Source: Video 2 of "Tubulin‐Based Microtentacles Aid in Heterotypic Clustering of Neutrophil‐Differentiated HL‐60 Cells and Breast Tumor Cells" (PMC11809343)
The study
The authors use HL-60 cells, a human promyelocytic leukemia line, made to overexpress Bcl-2 so that they survive longer, and turn them into neutrophil-like cells with 1.3% DMSO for 7 days. They examine surface protrusions on suspended cells, and test clustering, migration and attachment, with and without the microtubule drug Vinorelbine.

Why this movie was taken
It is part of a live comparison of undifferentiated and differentiated cells placed on fibronectin. This file is labelled as the day 7 differentiated cells, with no drug; the file number does not settle which of the four similar movies it is, so this rests on the caption. Cells were seeded from suspension over a fibronectin-coated 24-well plate. Single panel, phase contrast, no fluorescent marker. The methods state one image every 2 min for 24 h at 10x; no clock is printed, and the time span covered by this file is unsure. Scale bar 100 µm.

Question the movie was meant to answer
Do these cells attach to the fibronectin-coated surface, and if so, when and to what extent?

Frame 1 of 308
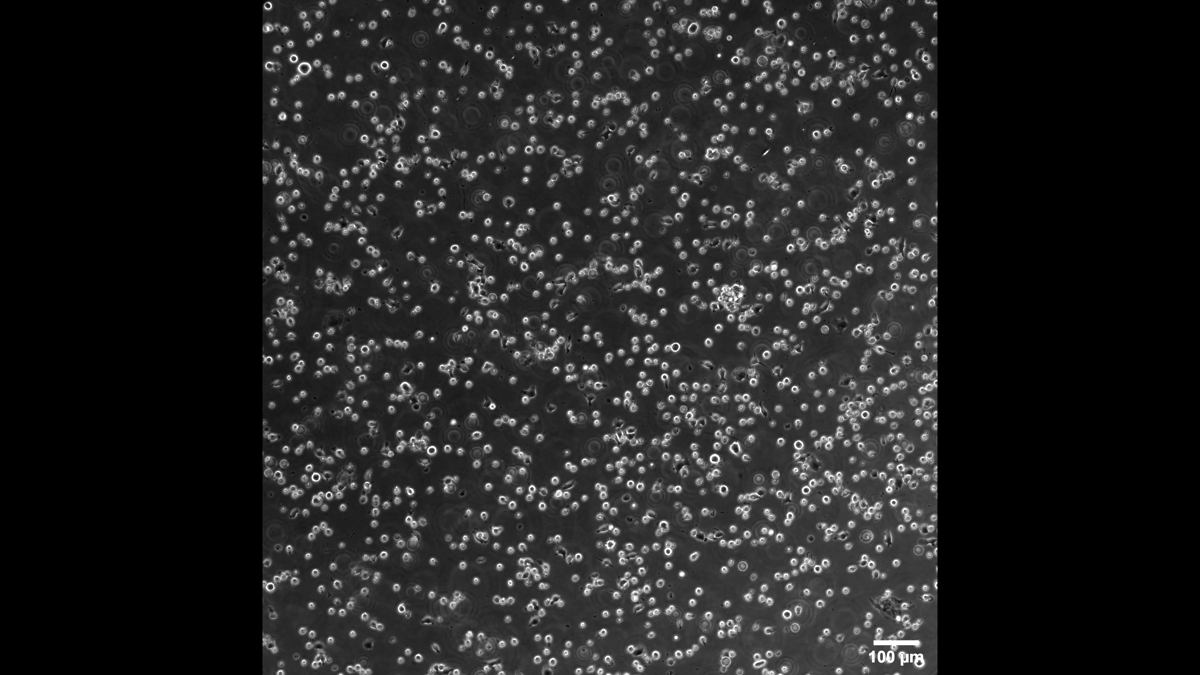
These are HL-60 cells, promyelocytic leukemia cells that DMSO pushes toward a neutrophil-like state, while extra Bcl-2 delays the apoptosis that usually follows differentiation. In other work, differentiation raises β2 integrins such as CD11b/CD18, which can bind fibronectin alongside β1 integrins. Once engaged, integrins couple to actin, so a cell can flatten, polarise and crawl. The experiment asks whether cells that lived in suspension make this switch, when, and in what fraction.

At this point most cells have not spread: they are compact spheres with bright phase halos, so they are still thick. Roundness does not prove they are unattached, since a settled cell may hold on through a small contact; only their drift or stability will tell. Some cells, blurred into concentric rings, are probably still above the focal plane and sinking. A minority already lie dark and thin with angular edges or tapered tails, so adhesion has begun in a subset, and this frame probably falls some time after seeding. That mixture may reflect uneven differentiation or different landing times. Small clumps also sit among the single cells, either carried over from suspension or formed by cell–cell adhesion. A few larger round cells may be less differentiated or polyploid.

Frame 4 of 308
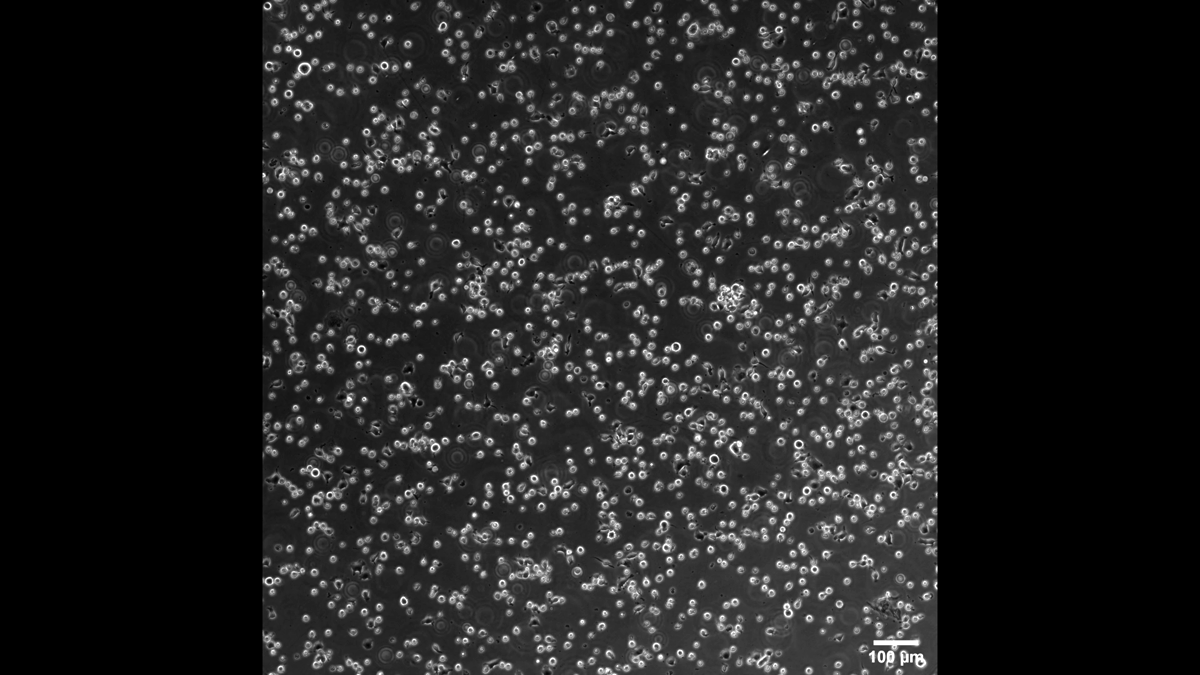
Many of the round cells are not firmly held: over a single time-lapse step their pattern among their neighbours has been reshuffled, and most can no longer be matched one to one. Cells keeping a spherical shape without a front or tail are probably rolling or drifting in the medium rather than crawling, though brief crawling between images cannot be excluded. Each image is held for several frames of the file, so the stillness before the jump is not a pause by the cells and needs no disturbance of the well to explain it.

Several flattened, angular cells, the large clump and some of the larger round cells stay almost in place, as expected if integrin contacts resist the forces that move their neighbours. Out-of-focus cells appear at new sites, so suspended cells are still moving through the medium and perhaps landing. A few more cells now look dark and angular, notably toward the left side, which suggests spreading has begun to recruit new cells, but roundness still dominates.

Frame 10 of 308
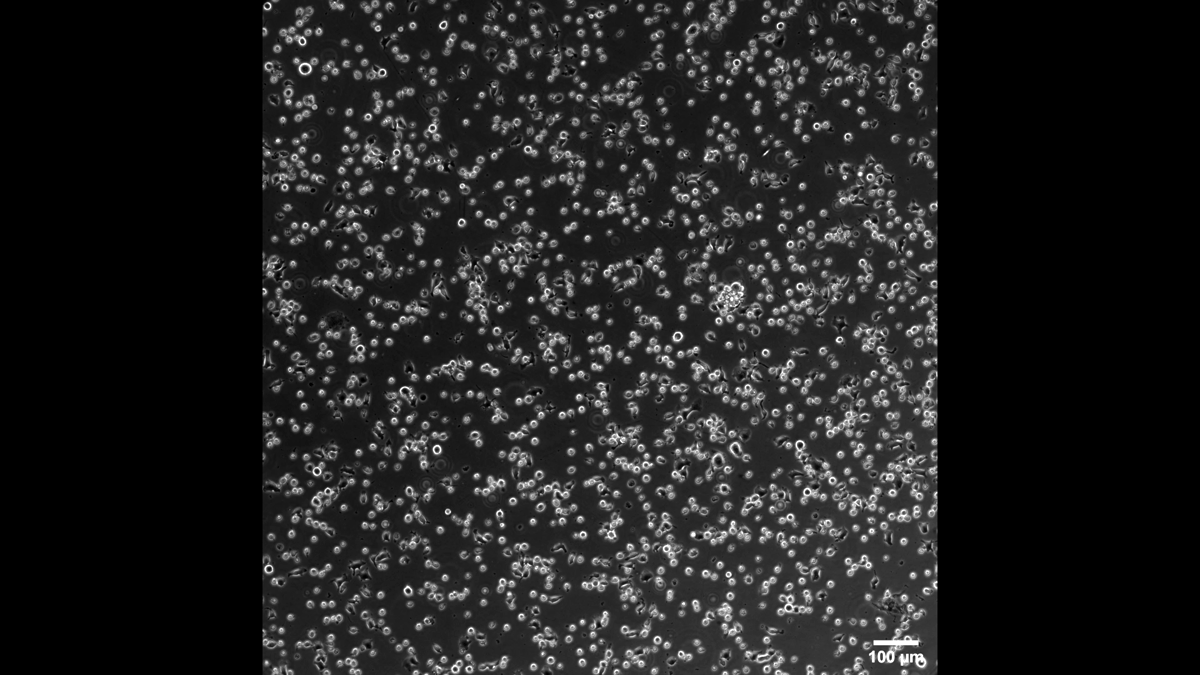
The cells are now settling and attaching: fewer remain blurred above the focal plane, while more lie dark, angular or drawn out on the fibronectin. The increase builds gradually and is scattered among single cells and loose groups, so cells seem to start spreading individually rather than as a front. Underneath, integrin contacts are probably recruiting talin and actin, letting Rac-driven protrusion flatten the cell. A large round cell below the main clump stays in place while it turns oval and loses its even halo, suggesting that an already held cell can then spread.

Most cells are still round, and many singles keep changing neighbours, so weak contact or rolling remains common. The main clump holds its site but now has a tighter, rounder outline; its members probably pull on each other more than they spread on the substrate, although loose cells drifting away from its edge could look similar.

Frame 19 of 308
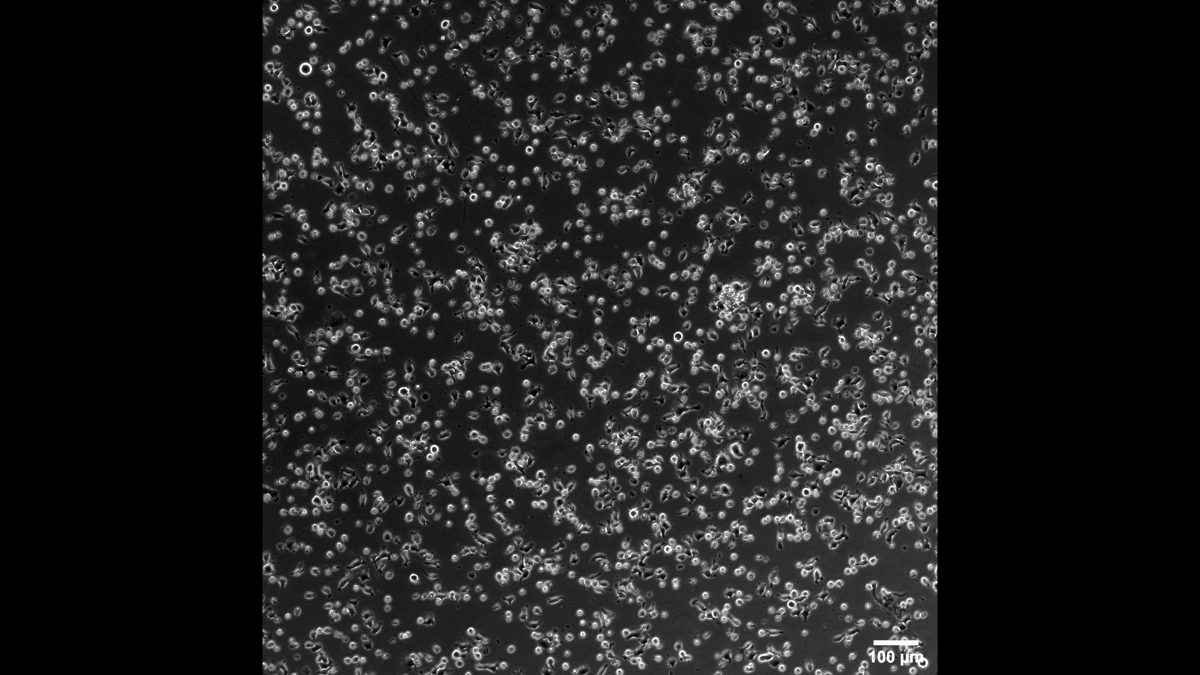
The cells are now moving from landing to active spreading: many more lie dark and flattened, with corners, short points or tapered tails, and hardly any remain blurred above the focal plane. The change builds steadily across the whole field, including isolated cells, so contact with neighbours does not seem to be required. Actin-driven protrusion is probably widening each integrin contact, while myosin tension draws the trailing parts into tails. One elongated cell stretches without leaving its place, so spreading need not mean migration.

Loose groups and chains also hold their places better than before, which suggests firmer attachment, though many round cells still shift.

The main clump is no longer tightening: its rim has loosened and angular cells lie beside it, so substrate adhesion may now compete with cell–cell cohesion, unless those cells arrived from outside. The larger cells differ: one below the clump stays round and bright, while another farther down turns polygonal, then spiky, yet remains thick, perhaps pulling on several small contacts.

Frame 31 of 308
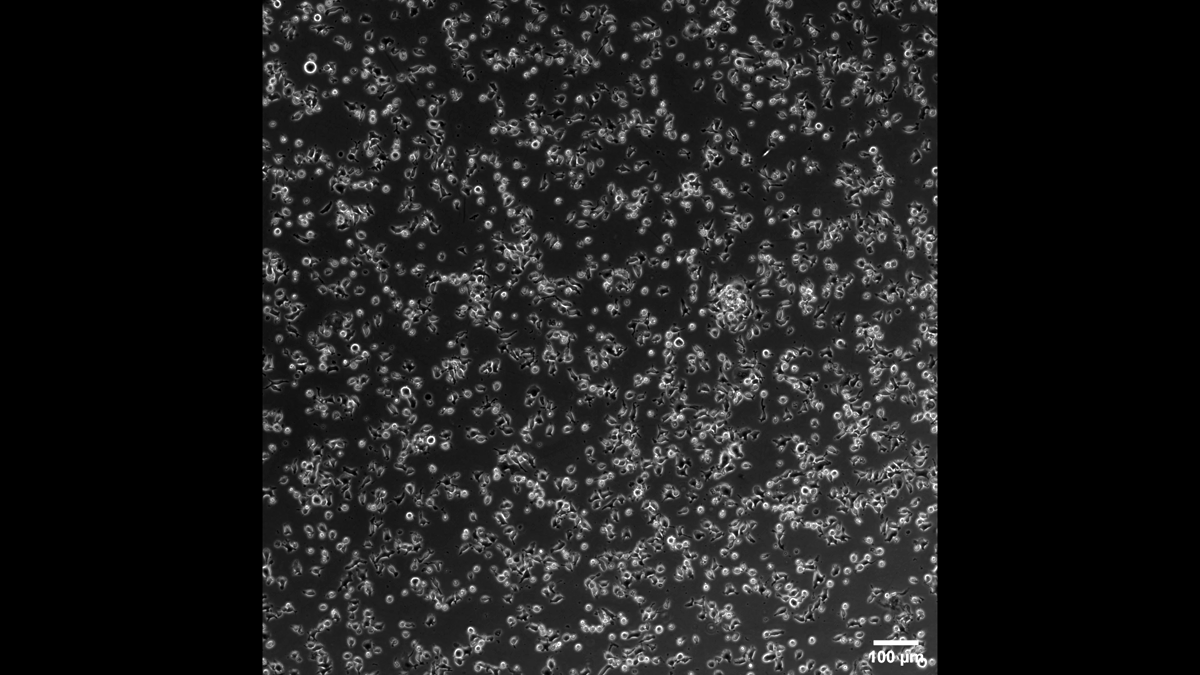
Spreading is becoming the common state: in the crowded areas, flattened, pointed or elongated cells now rival or outnumber the compact spheres, and the shift builds gradually. Many angular cells still change neighbours, so some have probably begun to crawl, with actin pushing a front and myosin retracting the rear, although individual paths cannot be followed with certainty. Attachment does not commit a cell to moving: a long, thin cell with a rounded end, below the main clump, keeps its place and shape throughout.

The clump supports the idea that substrate adhesion competes with cohesion. Its core stays thick and packed, while angular cells fringe its rim and a thin, flat sheet, probably a well-spread cell, appears along its upper edge. Arriving crawlers could add to that fringe.

The large round cell below the clump has become slightly angular, so its spreading may be delayed rather than absent; the very large one toward the upper left remains spherical.

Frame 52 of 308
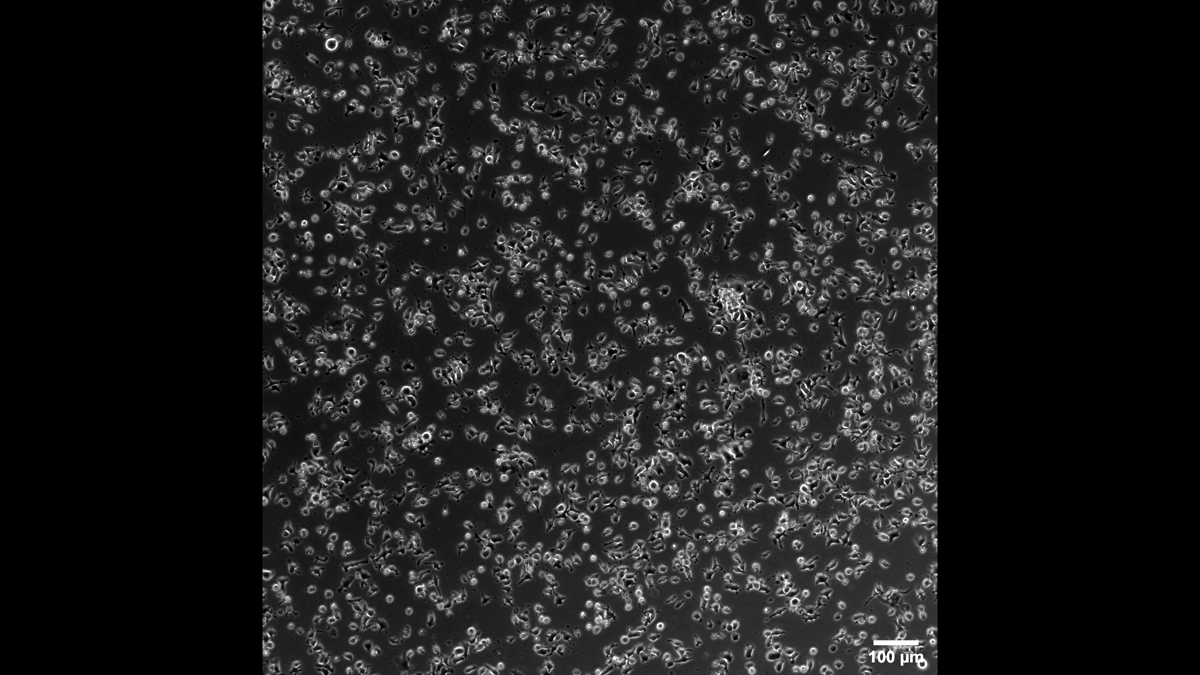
The population has shifted further from landing to a mostly attached state: bright, isolated spheres keep getting scarcer, and oval, angular or tailed cells now predominate. The shift is gradual and incomplete, since many compact cells remain. Most local patterns still rearrange, and because so many moving cells now have elongated or pointed shapes, crawling is a better explanation than rolling for much of it, probably through repeated cycles of integrin attachment and release. The long, thin cell below the main clump still does not move.

The large round cell just below the clump has shifted slightly and lost its even, bright ring, supporting delayed spreading. The very large cell at upper left instead stays spherical while travelling several cell diameters, so it is probably only weakly held and rolling, or being pushed by crawling neighbours.

The main clump keeps a thick core with elongated cells at its rim, while smaller groups flatten into angular cells with gaps between them. Cohesion therefore persists locally as substrate adhesion advances.

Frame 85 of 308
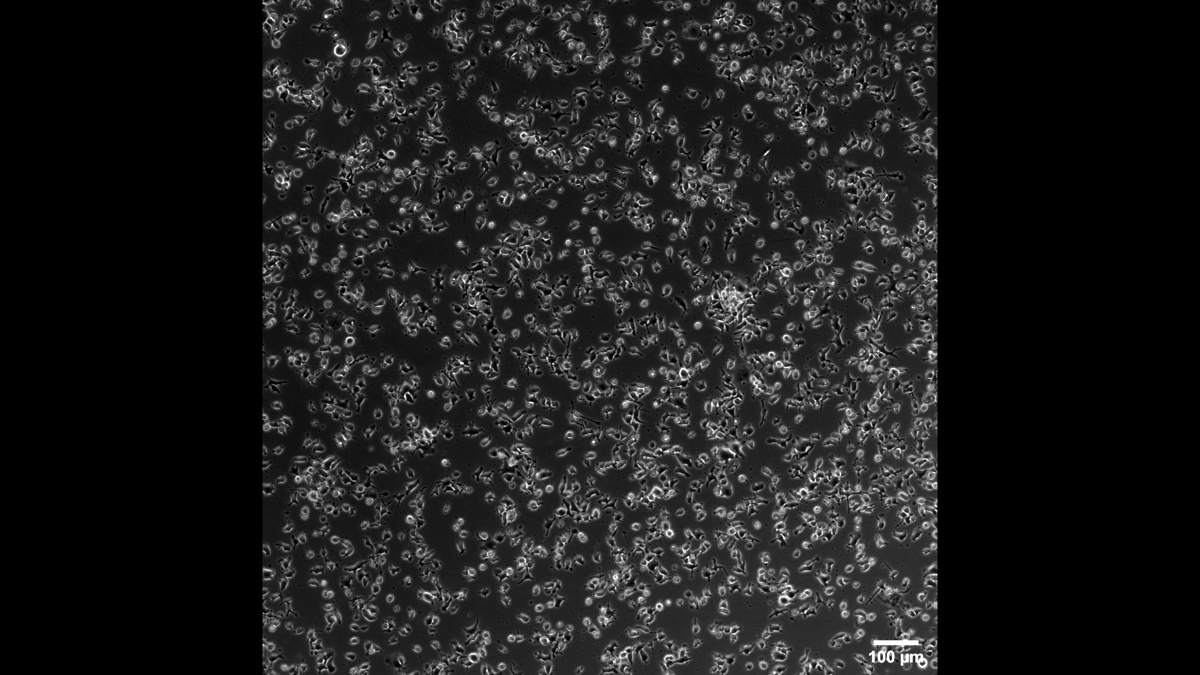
The cells now grip the fibronectin more tightly while spreading continues: compact, haloed cells fall by about another third and the dark, flattened area grows by about a quarter. Between successive images about four-fifths of local patches stay in place, more than at any earlier stage, so integrin contacts probably hold most cells from one image to the next. Slow redistribution still adds up over the interval, as several loose groups open, including those above and to the upper right of the main clump, and cells occupy some formerly bare ground. No shared direction is apparent, which suits individual crawling without a strong guiding gradient better than bulk flow.

Many cells carry several points or long tails. Probably several protrusions compete while integrin contacts hold some edges and myosin pulls on them, so attachment does not always produce one stable front. Compact cells remain throughout; some may be between spreading episodes, others poorly adherent.

The main clump keeps its thick core, and the thin cell below it still stays put. The very large sphere at upper left shifts by less than about its own diameter, then nearly stops, still unspread. This resembles loose holding or nudging by neighbours more than sustained crawling.

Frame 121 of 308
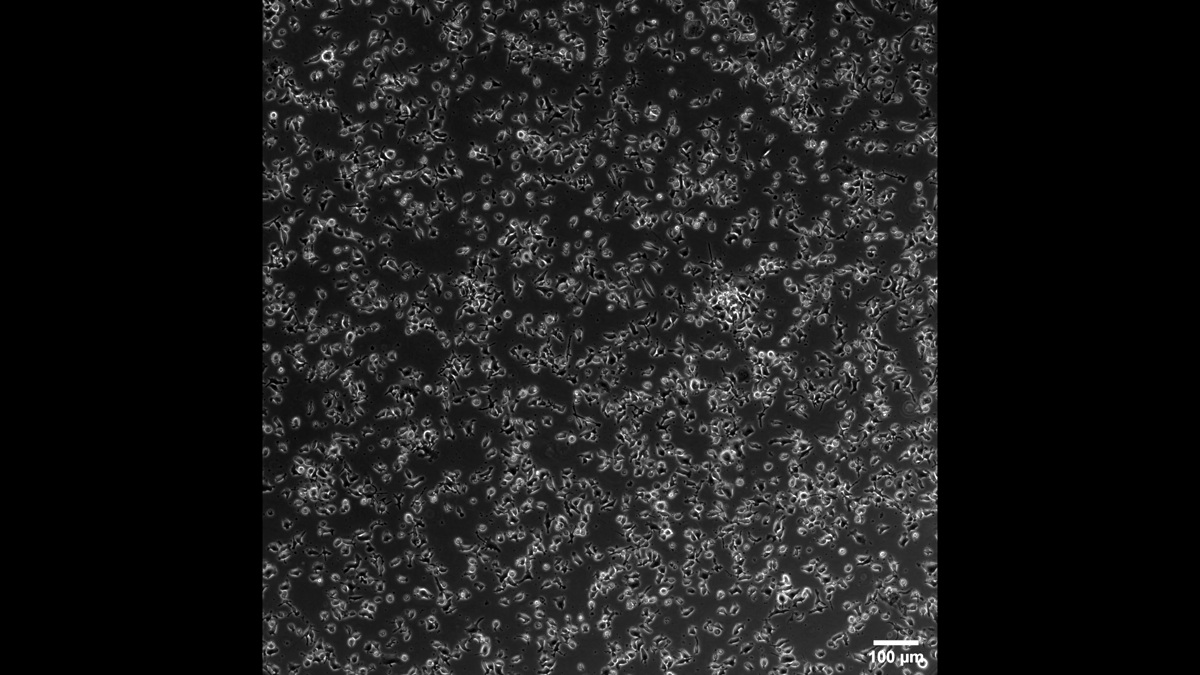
Attachment approaches its fullest extent: compact cells fall by roughly another third and the flattened area still grows, but each step adds less than before. Most cells stay in place from one image to the next, and the slow movement that remains rearranges neighbours only over the whole interval. Angular, oval and tailed cells predominate, while a compact minority persists. Loose groups form as well as dissolve: cells gather to the lower right of the main clump and in a patch well to its left, while bare lanes remain elsewhere. Chance encounters, brief cell–cell adhesion or local chemical signals could produce this. Small, immobile dark specks also accumulate on the bare fibronectin, probably fragments left by retracting tails or settled debris.

More cells now carry very long, thin extensions, including one that appears just above the clump. These are probably tails whose integrin contacts release slowly while the front advances, though stretched stationary cells would look similar. The thin cell below the clump still stays put.

The clump keeps its site, but its members are easier to tell apart, suggesting its core is slowly flattening. The very large sphere at upper left moves again, creeping roughly one diameter while still thick, with thin projections or touching neighbours at its edge, so weak adhesion remains possible.

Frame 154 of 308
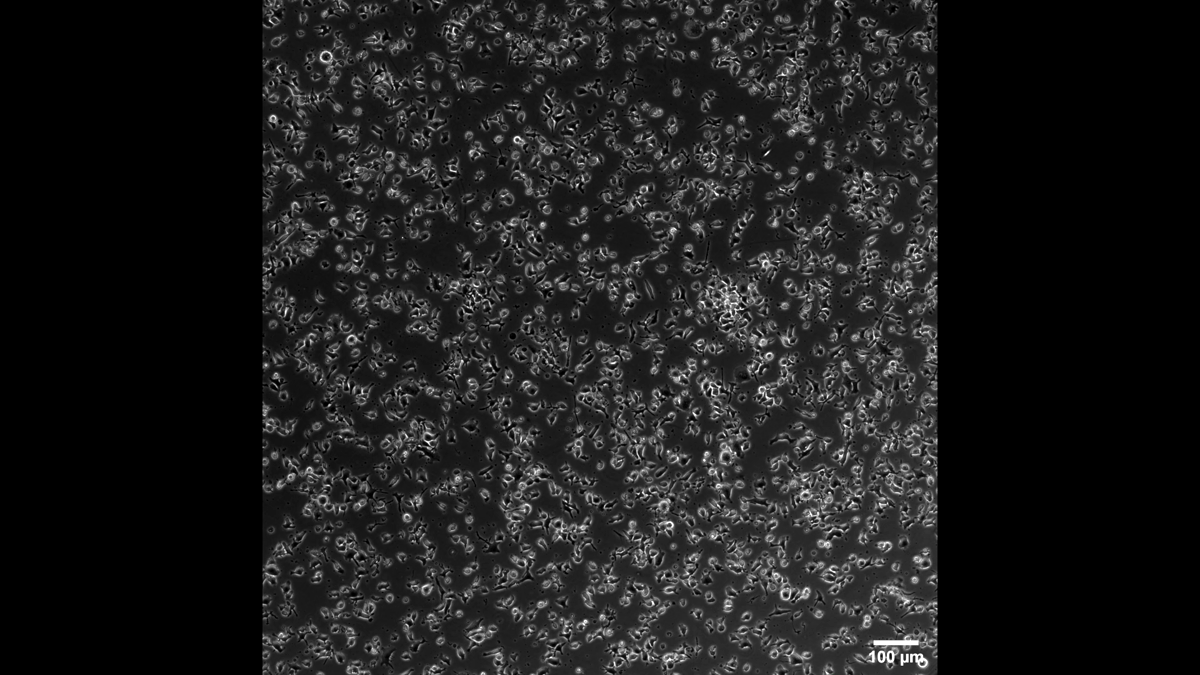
Spreading has reached its plateau, yet the attached cells are starting to move more: the balance of angular, tailed and compact cells barely changes, while the share of local patches that stay put between images falls from about three-quarters to two-thirds. Contacts are probably being released faster without cells losing their flat shape, as would happen if cells polarise and crawl once they have gripped. Small dark specks keep accumulating on the bare fibronectin.

Cells move gradually into formerly sparse ground at the lower right, where a flattened group gathers near the scale bar, while an area above and left of the main clump thins out. Without a shared direction, this still suits individual crawling with transient cell–cell contact better than flow.

The main clump keeps its site, with angular cells around a persistent core. The long extension above it also stays almost in place, so my earlier reading of a trailing tail now looks less likely than a stretched, stationary cell. The large cell below the clump remains anchored but thick. The very large sphere at upper left hardly moves and shows a smoother rim, so it still attaches without spreading, or merely rests there.

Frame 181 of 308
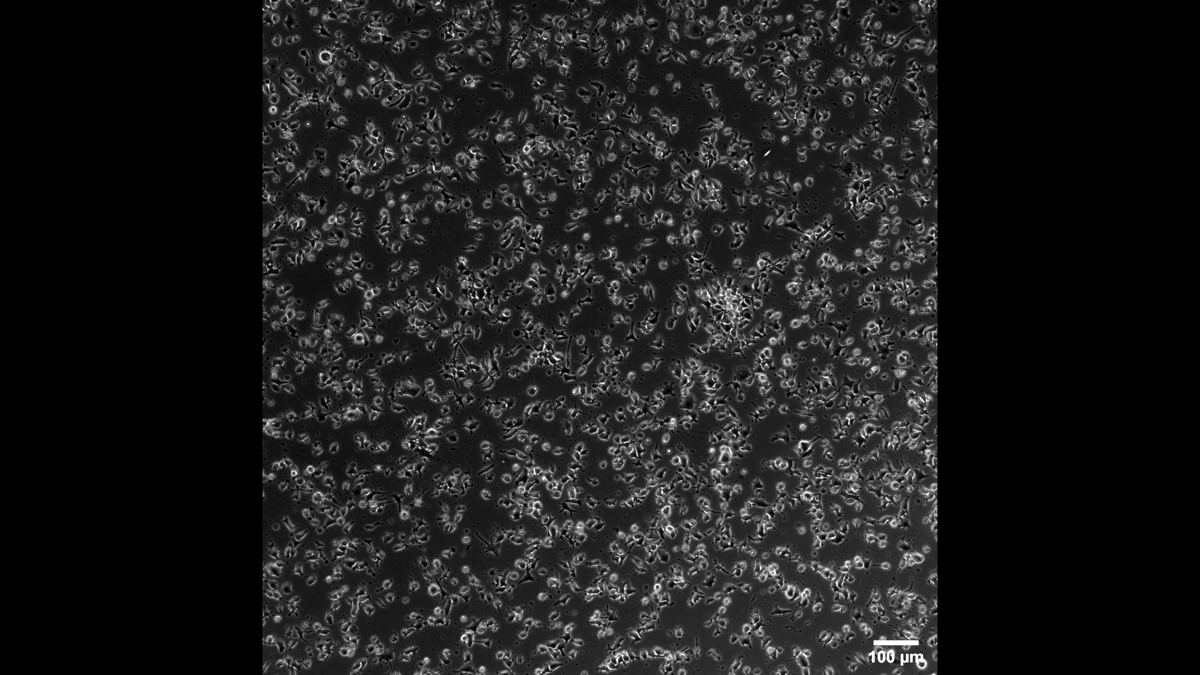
The cells remain spread but become clearly more mobile. Angular, tailed and compact cells keep roughly the same balance, while fewer local patches hold from one image to the next than before. Individual cells therefore probably cycle faster between gripping, spreading and retracting. Ground left of centre is now emptier, while cells gather elsewhere, including a short row along the bottom edge; this redistribution still shows no common direction.

The main clump keeps its site, but its core is less compact and bright by the end, with more individual angular cells extending below it. This supports substrate adhesion slowly gaining over cohesion, whether members flatten or leave.

The larger cells show that holding on, spreading and moving are separable. The anchored cell below the clump and a thick pair farther down barely move. Another large cell, to the right of the anchored one, has held its site since the first frame and lay flat when the interval began; it now draws up into a thicker, bright, angular body without leaving. So a spread cell can pull itself up again over contacts it keeps. The very large sphere at upper left still rests almost in place, unspread.

